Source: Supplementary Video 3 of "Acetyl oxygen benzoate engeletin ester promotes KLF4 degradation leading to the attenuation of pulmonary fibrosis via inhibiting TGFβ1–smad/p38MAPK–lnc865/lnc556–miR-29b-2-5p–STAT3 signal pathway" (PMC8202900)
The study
The authors test AOBEE in bleomycin-treated mice and in cultured mouse L929 fibroblasts stimulated with TGFβ1 as a cell model of fibrosis, and study two long non-coding RNAs, lnc865 and lnc556, in its action.

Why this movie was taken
It appears to belong to the wound healing assay. L929 cells in a 96-well plate were scratched with a scratcher and imaged automatically in an IncuCyte S3. The images are greyscale, with no fluorescent marker; a single field is shown, and the scratch runs horizontally across it in the first frame. The caption gives no treatment. The three videos may be untreated, TGFβ1, and TGFβ1 plus AOBEE cells, but which one this is remains unsure, and an RNA knockdown condition cannot be excluded. In the drug experiments TGFβ1 was 5 ng/mL for 72 h and AOBEE 24 µg/mL. Frame interval, total duration and scale are not given.

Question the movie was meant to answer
How do the fibroblasts at and behind the scratch edges behave over time, and does the cell-free area change under this condition?

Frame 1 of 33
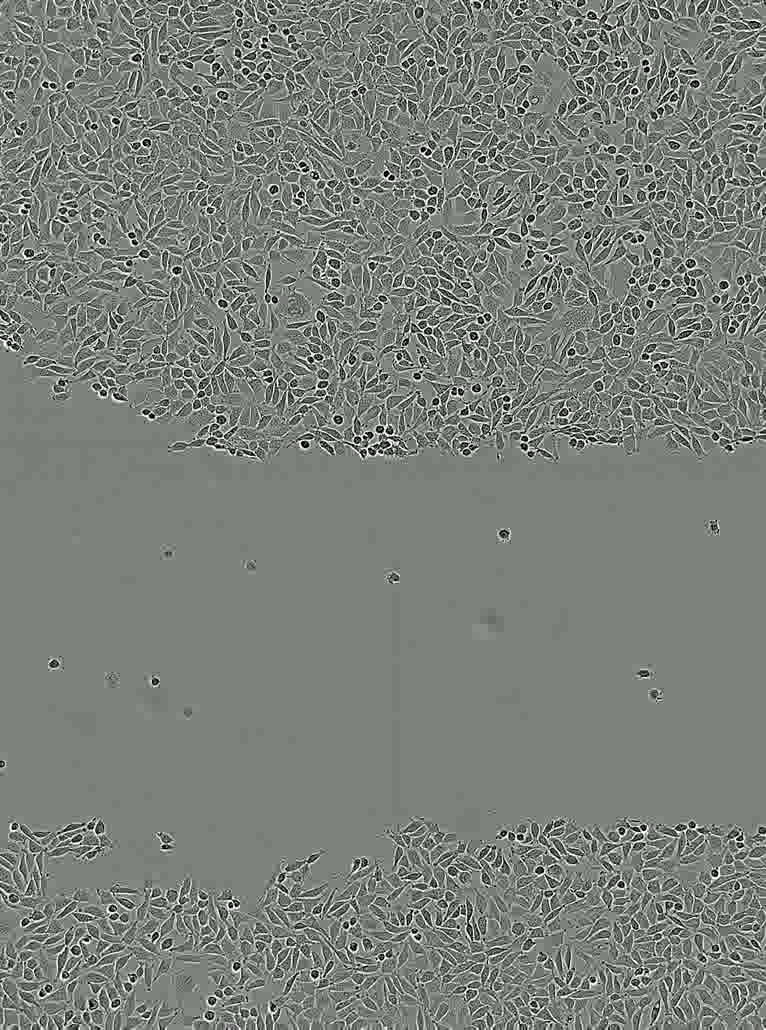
L929 fibroblasts have grown into two crowded sheets, and the scratch has just given their margins free surface to invade. Fibroblasts generally crawl by pushing out an actin-driven lamellipodium, gripping the substrate through integrins and pulling up the rear with myosin. Contact with neighbours restrains this, so losing neighbours on one side tends to polarise edge cells toward the gap. Because fibroblasts hold each other only loosely, they often advance as individuals or loose streams, and division behind them can add cells. TGFβ1, through Smad and other pathways, can drive fibroblasts toward a migratory, matrix-producing, contractile state; the assay asks whether this condition changes gap closure, though which treatment these cells received is unknown.

For now the wound is wide open. Behind both margins the cells are packed as spindles and polygons, with no common orientation toward the wound. Scattered round, compact cells are probably a mix of dividing and weakly attached or dying cells, which shape alone cannot separate. Along the margins, many cells are rounded or clumped, likely from the scrape, and only a few extend short tips into the gap. The ragged lower margin suggests uneven tearing, and the few isolated round bodies in the gap are probably dislodged cells or remnants rather than migrants.

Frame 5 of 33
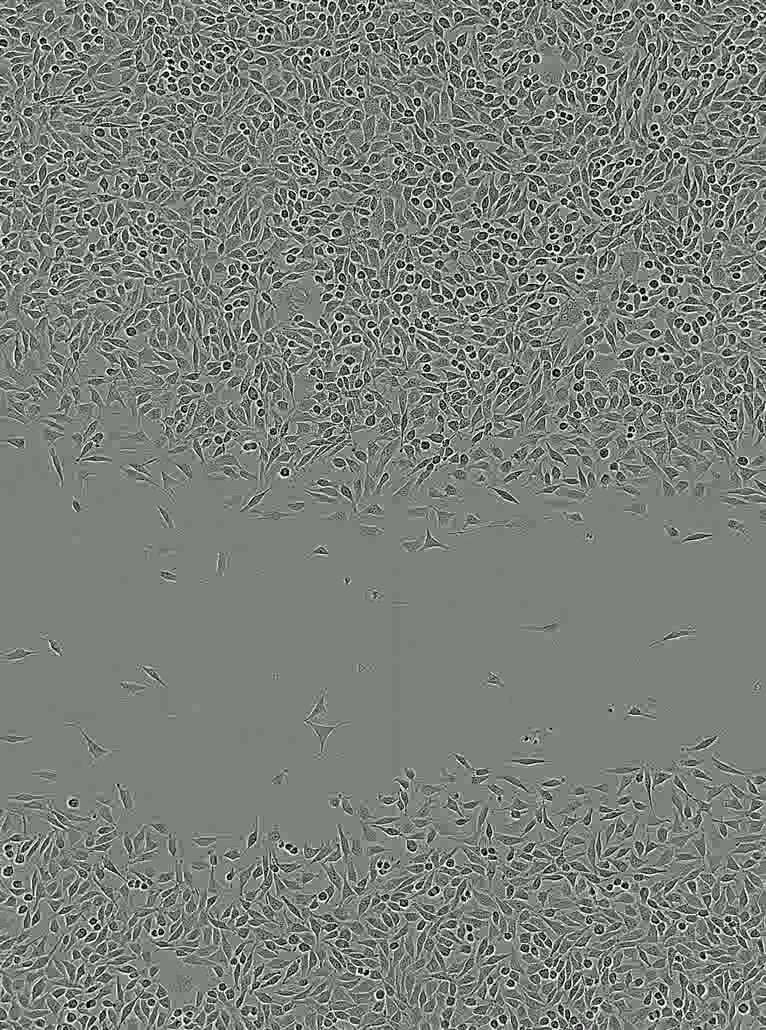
The fibroblasts have switched from recovering to invading, and they do so as loosely connected individuals. By frame 2 the rounded, clumped edge cells have largely given way to spread ones, so most probably regained adhesion, though some may have detached. Both margins then fray into spindle and triangular cells with open space between them, many pointing into the wound. This fits lamellipodial crawling by cells freed of neighbours on one side. Closure is already substantial: about a third of the bare area is gone, and the notch in the upper margin is filling.

Spread cells appear mid-gap by frame 2, well ahead of either front, so they were probably dislodged cells that re-attached or settled from the medium. Some of the round bodies I called possible remnants were therefore probably alive.

Behind the upper margin the sheet stays packed while round cells, often paired or clustered, become more numerous. Division is plausible, but crowding or weakened adhesion could also round cells, so the contribution of proliferation remains unresolved.

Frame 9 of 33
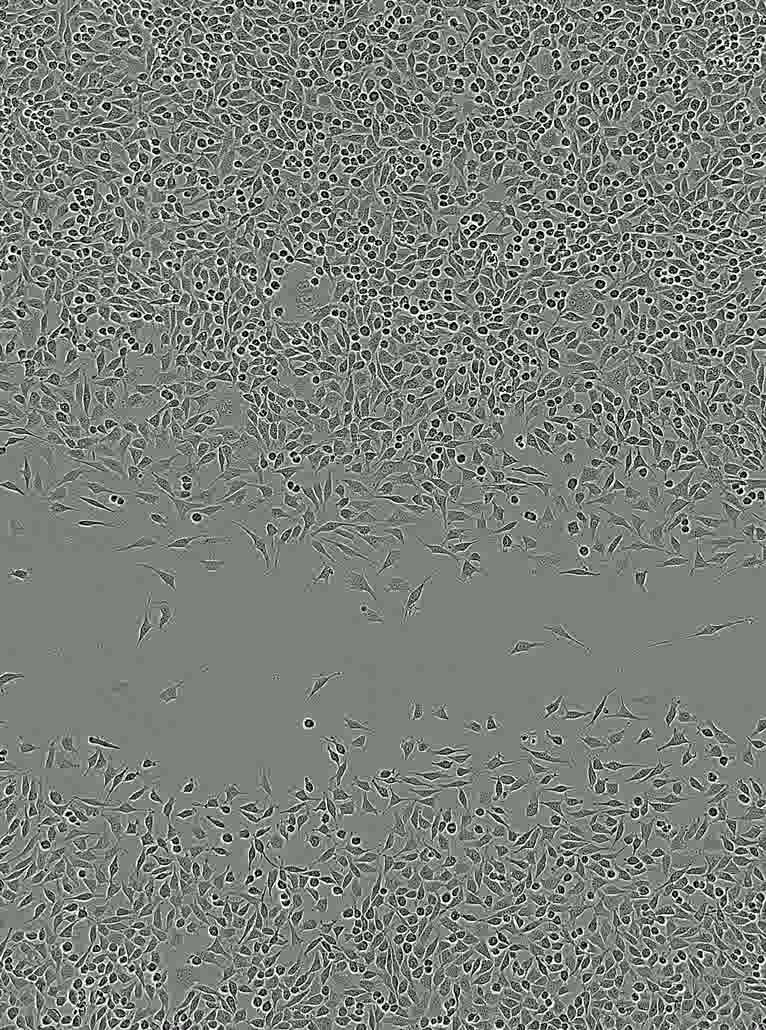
The fibroblasts keep invading from both sides, so well over half the bare area is now covered, though the gap is still open along its whole length. They advance by dispersal: each margin has become a broad, loose belt of spindle and triangular cells with bare substrate between them, while the upper sheet stays packed. Leaders do not all point straight across; many lie oblique or along the edge. This suggests that cells crawl persistently but loosely steered, with net advance coming largely from having more room ahead than behind.

Division now looks more likely to contribute, because tight round pairs also appear within the sparse belts, where crowding is a poor explanation. Mid-gap, a well-spread triangular cell at frame 8 is a single round cell at frame 9, probably rounding for mitosis; two spread daughters would help confirm it.

In the upper sheet an abnormal division is more visible. A smooth, very flat cell with a granular centre balls up into an outsized round cell at frame 6, and three or four tight round cells stand in its place at frame 7. That is most simply a multipolar division of a polyploid cell, as occurs in mouse fibroblasts made tetraploid [PMC3248137]. How much of the closure is proliferation rather than migration remains unresolved.

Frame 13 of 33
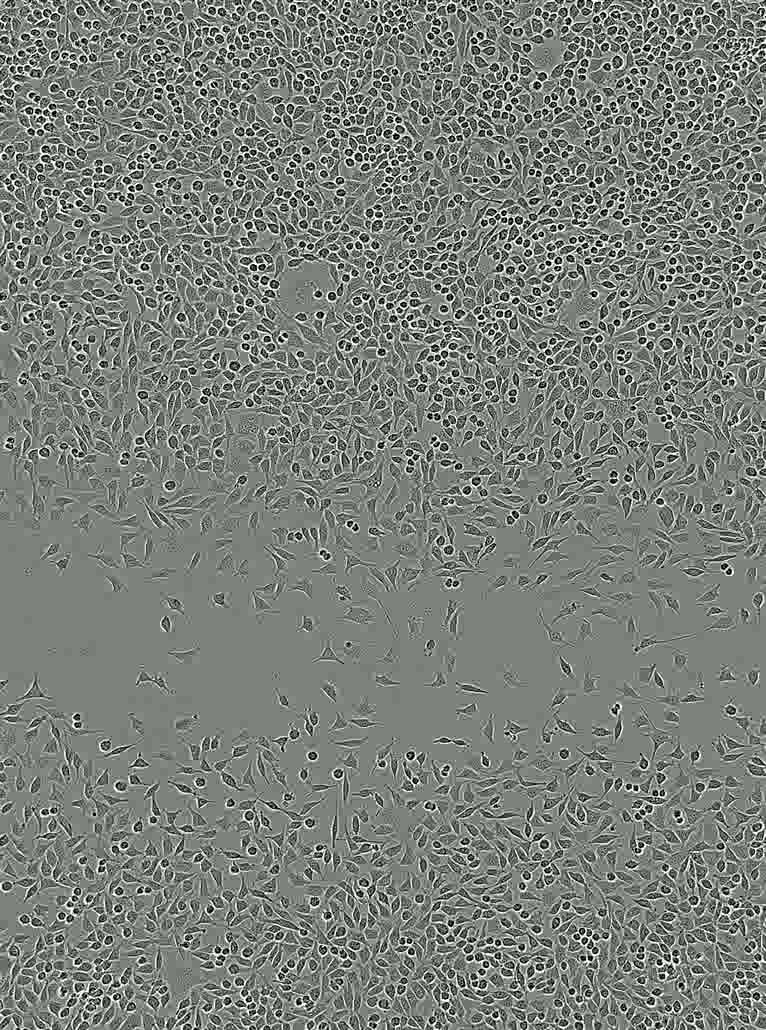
The two fibroblast fronts are beginning to mix, so closure now proceeds by scattered cells filling the space rather than two edges meeting. On the right half, spindle and triangular cells from both sides dot the whole width of the gap, while its left part keeps a clear, narrower lane. Cells still point in varied directions, which fits loosely steered crawling into free space. The lower belt also becomes more populated, while the upper sheet is, if anything, more crowded than at the start, so the advance has not depleted it.

Division now has good support inside the gap itself. The mid-gap cell that was round at frame 9 is replaced at frame 10 by two spread cells and a small round body, probably daughters plus a third product or a dying fragment. Further left, an isolated spread cell at frame 11 is round at frame 12 and is replaced at frame 13 by two small, adjacent spread cells, while its nearest neighbour is still separate, so these are most simply its daughters. Cells that reached the gap early are therefore multiplying there. Proliferation helps populate the wound, but its share relative to migration remains unmeasured, as does any treatment effect.

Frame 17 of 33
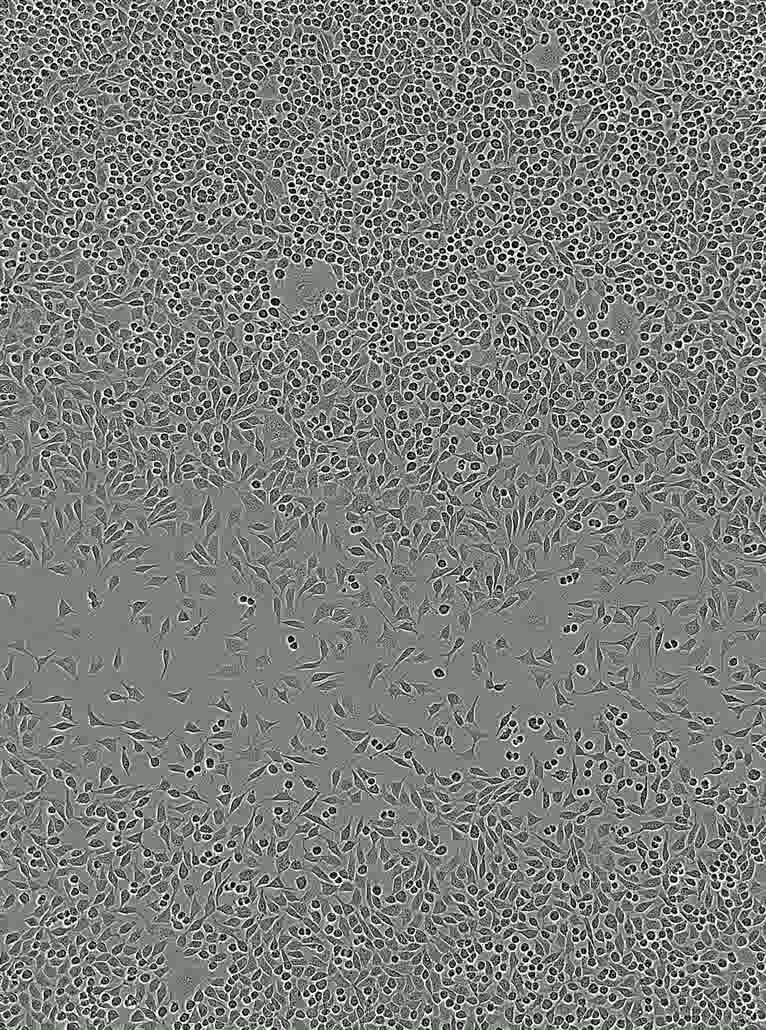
The fibroblasts have now colonised the whole length of the wound: the clear lane that persisted on the left at frame 13 is crossed by scattered spindle and triangular cells, so the two populations intermingle everywhere. The gap remains a low-density band with bare substrate between cells, so it is bridged but not yet confluent. The belts on both sides thicken together, as expected if loosely steered crawling continues while division adds cells. Tight round pairs keep appearing among the sparse gap cells, supporting local proliferation, though its share is still unmeasured.

In the upper sheet, clusters of round cells recur in the same areas from frame to frame. Mitotic rounding is brief, so crowding probably keeps many of these cells compact, although successive divisions cannot be excluded. A few smooth patches also stay open within this packed sheet, some with a granular centre and moving little. They are probably very large, thinly spread cells, possibly polyploid or senescent, rather than unfilled holes.

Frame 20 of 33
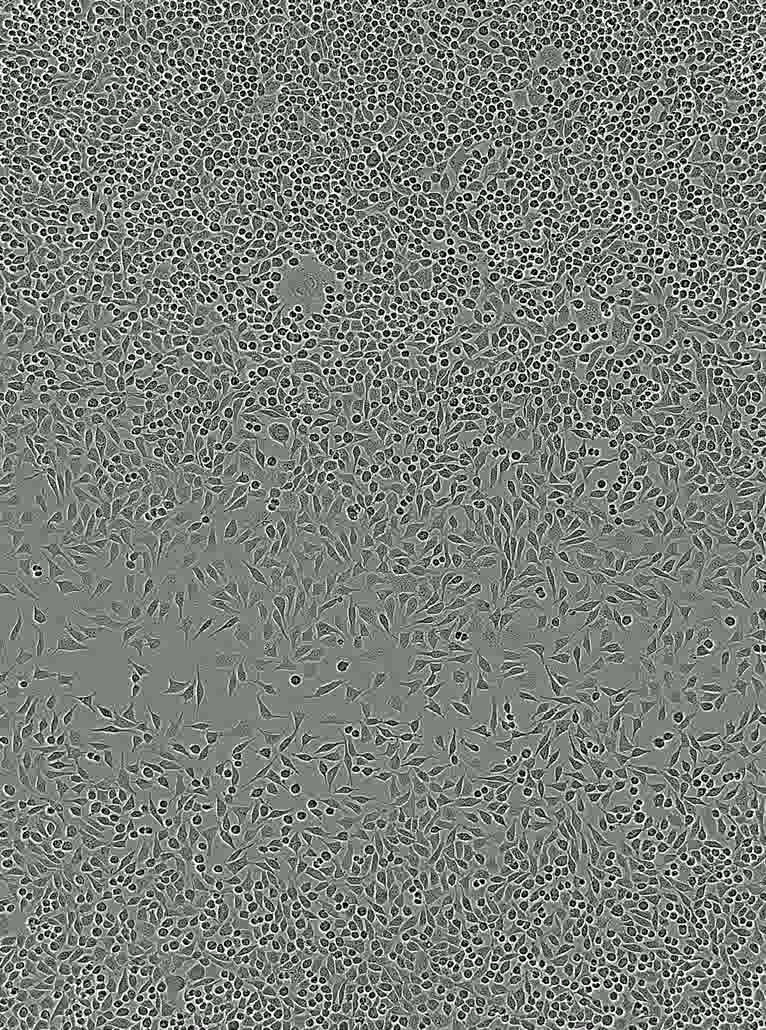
The fibroblasts keep filling the bridged wound by loose infiltration from both sides. The right half now holds a fairly even scatter of spindle and triangular cells, while the largest bare pocket remains on the left, where the clear lane lasted longest. Isolated round cells and pairs still appear among the spread gap cells, consistent with local division. Behind the upper front, compact cells stay abundant as spread cells continue to occupy the wound, so outward movement has not visibly relieved crowding there.

Two more of the smooth patches now show themselves to be living giant cells, which a bare hole could not do. The one in the lower sheet completes a cycle: it draws up into a very large rounded cell at frame 18, is two large, touching bodies at frame 19, and is two flat, still oversized cells at frame 20. That is a division in two, so this giant was cycling rather than senescent. Its large daughters suggest that a polyploid cell can divide without returning to normal size. Another giant, near the upper front, is rounding by frame 20, probably also for mitosis, though detachment or death is possible and its outcome is not yet visible.

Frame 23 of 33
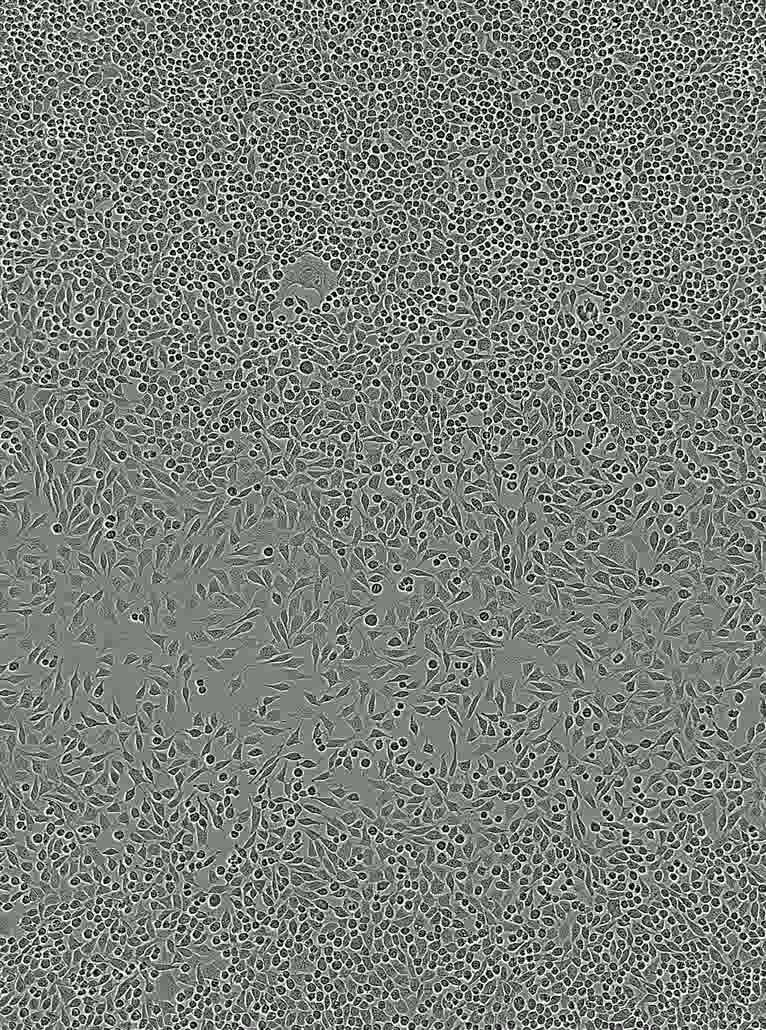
The fibroblasts are now closing the last sparse pocket while the populations behind them grow denser. Spindle cells and round pairs break up the bare area on the left, although the wound centre is still loosely populated. Compact, closely packed cells extend nearer the wound in the upper sheet and become more prominent deep in the lower one. Crawling alone would tend to thin these sheets, so division probably supplies cells throughout the culture, though cells arriving from outside the field could contribute.

The giant cell near the upper front, rounded at frame 20, breaks into a cluster of small round lobes at frame 21, yet a single large granular cell lies there at frame 22 and is broader at frame 23. The lobes most likely were furrows that regressed, so the cell failed cytokinesis and stayed one giant; blebbing followed by recovery is an alternative. A third giant, in the upper sheet toward the right, follows the same path: it is flat with a granular centre through frame 21, balls up at frame 22 and is lobed by frame 23. It may be dividing abnormally, re-spreading or dying. The largest giant cell is still flat, but one edge has started to draw in at frame 23.

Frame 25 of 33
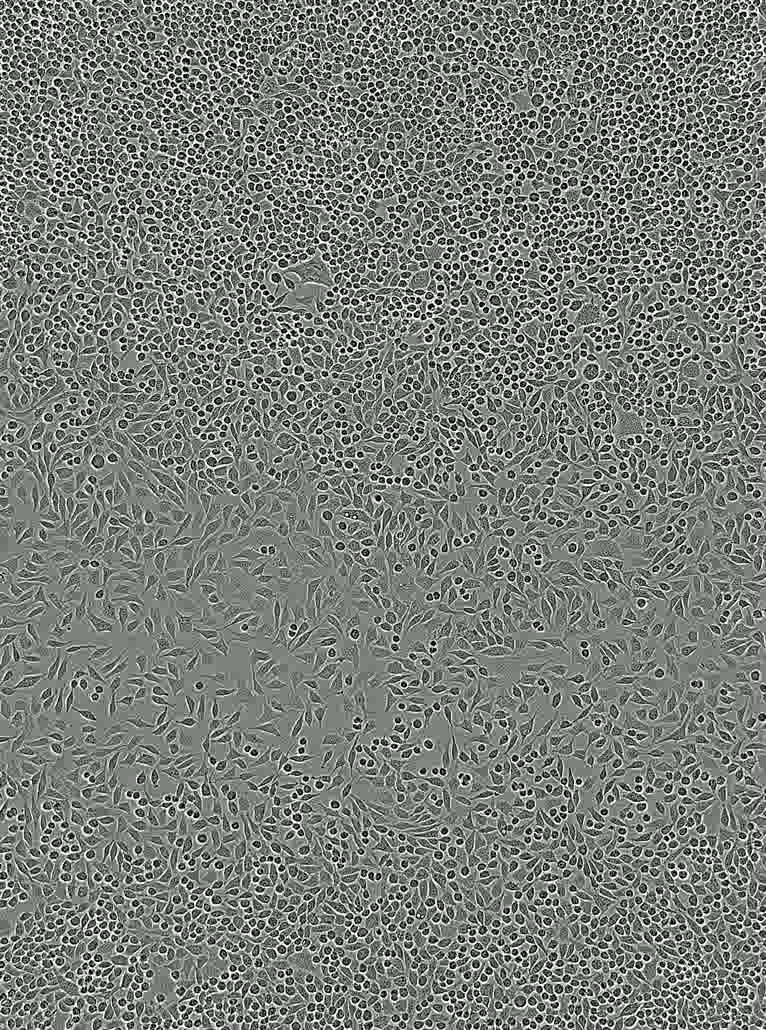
The fibroblasts keep infilling a bridged wound, and the change is now gradual. Spindle and triangular cells further divide the left pocket into smaller bare patches, and round pairs persist among them, while the wound centre stays looser than either sheet. The packed zones still gain cells, so continued crawling plus cell division remains the simplest account.

The third giant cell now argues against death: where it was lobed at frame 23, a flat, granular, very large cell lies at frame 24 and remains at frame 25. Like the giant near the upper front, it most likely re-spread without producing separate daughters, as would follow failed cytokinesis or mitotic slippage, which keep a cell polyploid; a brief loss of adhesion is an alternative. Just nearer the wound, another large granular cell rounds up over frames 24 and 25. The largest giant cell keeps drawing in: a spindle neighbour has entered the space along its retracting edge by frame 24, and by frame 25 the cell is angular with smooth space beside it. This may be the start of rounding for division, but simple retraction or detachment cannot be excluded.

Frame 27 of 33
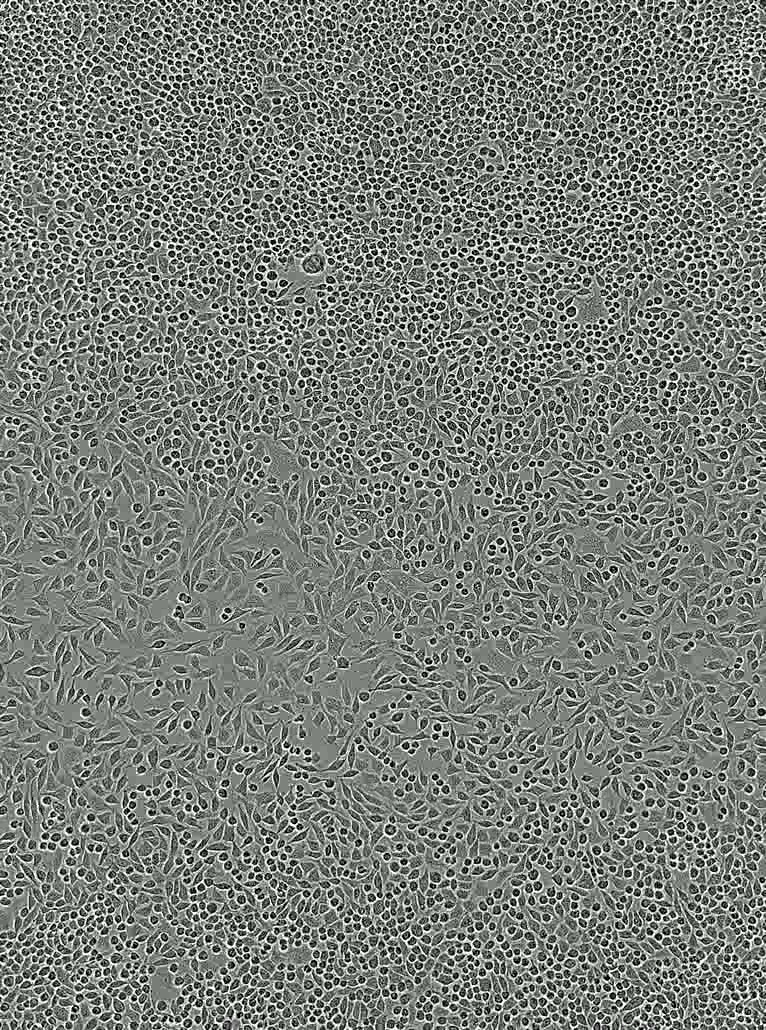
The fibroblasts are still turning the bridged wound into a continuous layer. Spindle cells and round pairs now split the former left pocket into small bare patches, and the wound centre is approaching the density of the loose belts beside it. The lower sheet is also more crowded, and the upper sheet stays packed while its dense zone reaches toward the wound, so division must probably be replacing the cells that crawl outward.

The largest giant cell resolves the ambiguity of its angular shape: it keeps shrinking at frame 26 and is a very large round cell by frame 27, with the area it vacated only partly filled by neighbours. Retraction was therefore the start of rounding, most likely for mitosis, although detachment or death remains possible. The third giant cell stays flat and granular, which supports re-spreading rather than death. The large cell nearer the wound that was round at frame 25 meets a different end: a cluster of several small, bright-edged bodies stands in its place at frame 26, and a few compact cells lie there at frame 27. It either divided into several daughters or fragmented while dying, and compact neighbours make the two hard to separate.

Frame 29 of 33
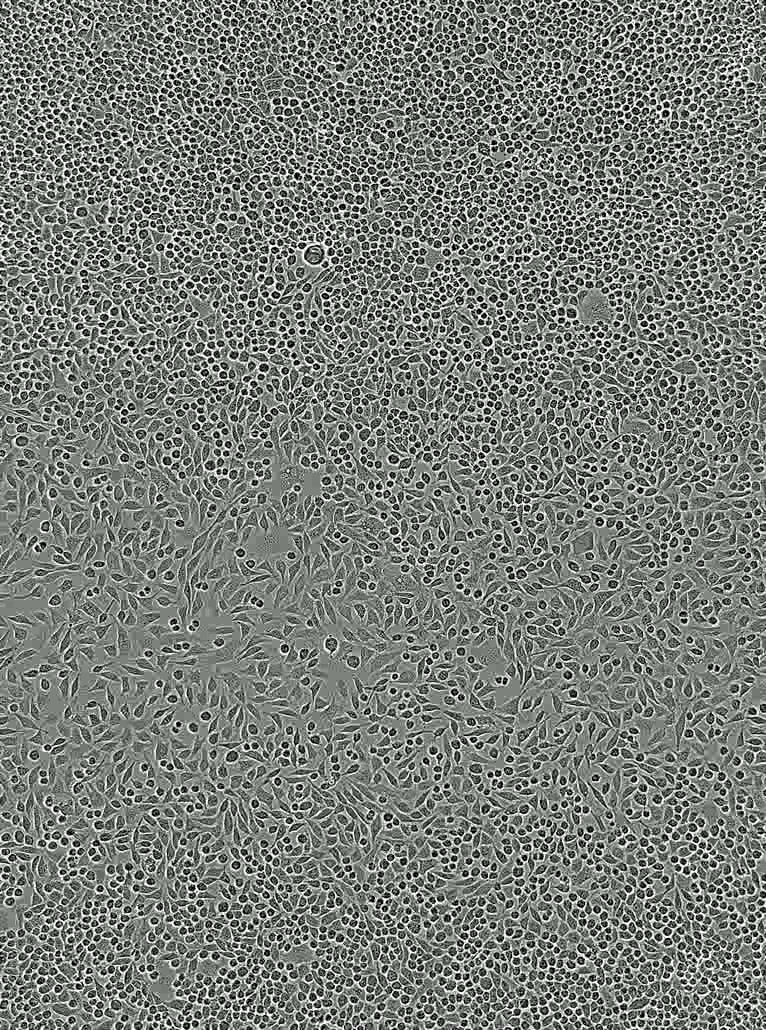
The fibroblasts are still densifying the bridged wound, but only gradually. Spindle cells and round pairs occupy more of the centre, yet small bare patches remain on the left and the band is still looser than either sheet. Both packed sheets go on gaining cells, so cell production exceeds what outward crawling removes.

The largest giant cell stays round through frames 27 to 29 without visible daughters, while spindle neighbours crawl into most of the space it vacated. The third giant cell was clearly balled up only at frame 22 and was flat by frame 24, so this longer rounding suggests delayed mitosis, perhaps because a polyploid cell struggles to align many chromosomes. Detachment or death remains possible, although the cell has not fragmented. The third giant cell remains spread and granular.

Mid-wound, a few round cells are noticeably larger than their neighbours by frame 29. They are probably large cells entering mitosis, but their outcome is not yet visible.

